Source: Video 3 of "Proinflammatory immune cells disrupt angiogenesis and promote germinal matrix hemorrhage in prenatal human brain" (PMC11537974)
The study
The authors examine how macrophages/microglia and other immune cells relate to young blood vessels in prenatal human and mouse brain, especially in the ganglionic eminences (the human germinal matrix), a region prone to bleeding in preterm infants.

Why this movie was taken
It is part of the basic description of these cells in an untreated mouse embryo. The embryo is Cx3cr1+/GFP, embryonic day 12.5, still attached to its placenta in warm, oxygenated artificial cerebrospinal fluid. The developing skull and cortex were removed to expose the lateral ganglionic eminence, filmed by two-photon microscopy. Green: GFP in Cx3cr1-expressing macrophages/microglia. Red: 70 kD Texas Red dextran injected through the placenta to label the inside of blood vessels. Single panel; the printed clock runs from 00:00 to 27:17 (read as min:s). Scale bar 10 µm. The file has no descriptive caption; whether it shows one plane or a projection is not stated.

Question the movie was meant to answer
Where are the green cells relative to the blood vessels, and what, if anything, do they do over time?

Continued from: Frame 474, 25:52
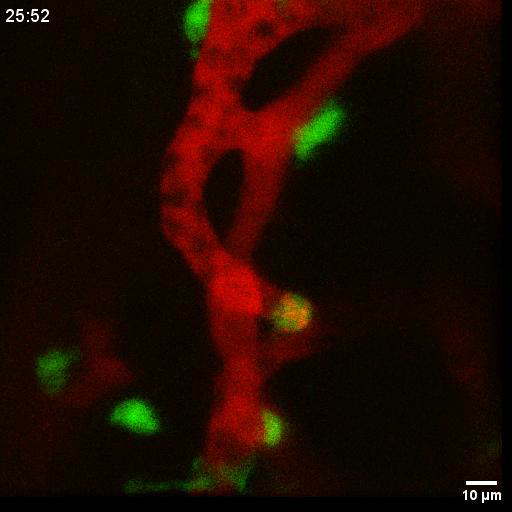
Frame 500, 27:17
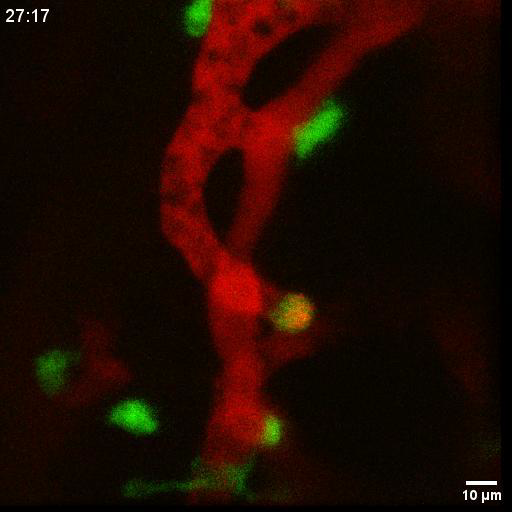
The uppermost macrophage completes its withdrawal: the last GFP spot draws up to the soma and merges with it by about 26:50. The soma's lower edge also recedes by about 1 µm, so the cell rounds up or shifts slightly toward the edge of the field, where part of it is hidden. It has probably reabsorbed the membrane and cytoskeleton of its process. This supports a reversible survey of the wall; the body never moved along the route the process had taken.

The GFP/dextran cell stays anchored while its patches gather into one bright mass: its brightest dextran is now about a quarter to a third brighter than a few minutes earlier, although its GFP has not changed and the vessels have not brightened. Endocytic compartments that cluster or fuse would do this, though uptake remains an inference and depth could contribute.

The macrophage near the bottom keeps its bridge and far end; one prong at the vessel brightens into a separate spot, then fades. Blood cells in the left arm remain mostly stalled around the dark gap, with small regroupings.

Over 27 minutes, then, most of these macrophages kept stable perivascular positions, including the stretched cell; the clearest behaviour was local probing. What that contact does for the vessel is not shown here.

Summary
In this embryonic germinal zone, a dextran-filled, immature vessel plexus is accompanied by Cx3cr1-GFP macrophages/microglia, mostly compact, some with thin processes. Most keep their places for 27 minutes: the stretched cell stays against its branch, and slow displacements of about 5 µm at the left are shared with the nearby vessel, so they are mainly tissue drift.

The uppermost macrophage is the clearest exception. After small early probes, it extends a process down the vessel's outer wall from about 07:00, at roughly 1.6–2.5 µm/min, reaching 17–18 µm by 16:50 and about 20 µm beyond the soma by 19:40. Its tip twice turns into the tissue (about 15:05 and 17:25) and sends a branch over the vessel (by 20:11). The process retracts at about 3 µm/min and merges with the soma by 26:50. The soma never follows, so this was reversible probing, probably driven by the cytoskeleton. The elongated cell near the bottom shifts GFP from its far end to its vessel end around 14:00.

Blood cells, probably primitive erythrocytes, first move to and fro. Both arms of the loop carry them toward the lower trunk after 02:20, pause at 03:35–04:50, then carry them away from it. From about 06:00 flow dies down in every resolved path; afterwards only a few cells creep up the right limb. No gross leak appears. The left arm's elbow blunts by about 5 µm in all, but abrupt depth steps (05:27, 06:33, 18:03, 22:25) explain the other apparent narrowing and filling.

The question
Most of the GFP cells are perivascular, touching or within a few micrometres of dextran-filled lumen, and most stay there. Frames 00:00 and 27:17 show the stable positions; 09:57, 20:11 and 27:17 show one cell extending, then withdrawing, a process along the wall. The movie answers position and short-term behaviour only partly. The dextran labels lumen rather than endothelium or pericytes, so true contact is not resolved, and depth is uncertain: whether the bottom cell crosses or wraps the vessel remains open, as does whether any cell lies inside a lumen. Few cells are visible, the probing one is cut by the field edge, and blood flow has nearly stopped for the last 20 minutes. Cells in companion movies of the study appear to shift their bodies more, so this stability may not be general. Crawling, division and any effect on the vessel were not convincingly seen here.

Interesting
First, blood flow reverses, pauses and then stops in both arms together (02:20–07:30). A common pressure loss, perhaps from a failing heart or placental supply or from the surgery, is likelier than a local plug or a segment marked for pruning. Confidence in the arrest of visible blood cells is high, in its cause low. The long process grows only after the arrest, which may be coincidence or a response to low oxygen or flow. Heart-rate recording, line scans and labelled erythrocytes in more embryos would test this.

Second, one rounded macrophage carries dextran patches throughout (00:00, 05:24, 18:03, 27:17). They rearrange over minutes and finally gather into one brighter mass, as endocytic compartments would. It may have taken up tracer from the blood or from a small local leak. I am fairly confident of uptake, but not of its route. Z-stacks with lysosome, endothelial and basement-membrane labels, plus a non-endocytosed luminal marker, would test this.

Third, the probing macrophage alternates outward hooks with a vessel-side branch before retracting (15:05–22:22). It may be comparing vessel and tissue cues. Confidence is moderate for the switch and low for the cause. Rapid volumetric imaging of many cells, with blockade of candidate receptors or chemokines, could test it.

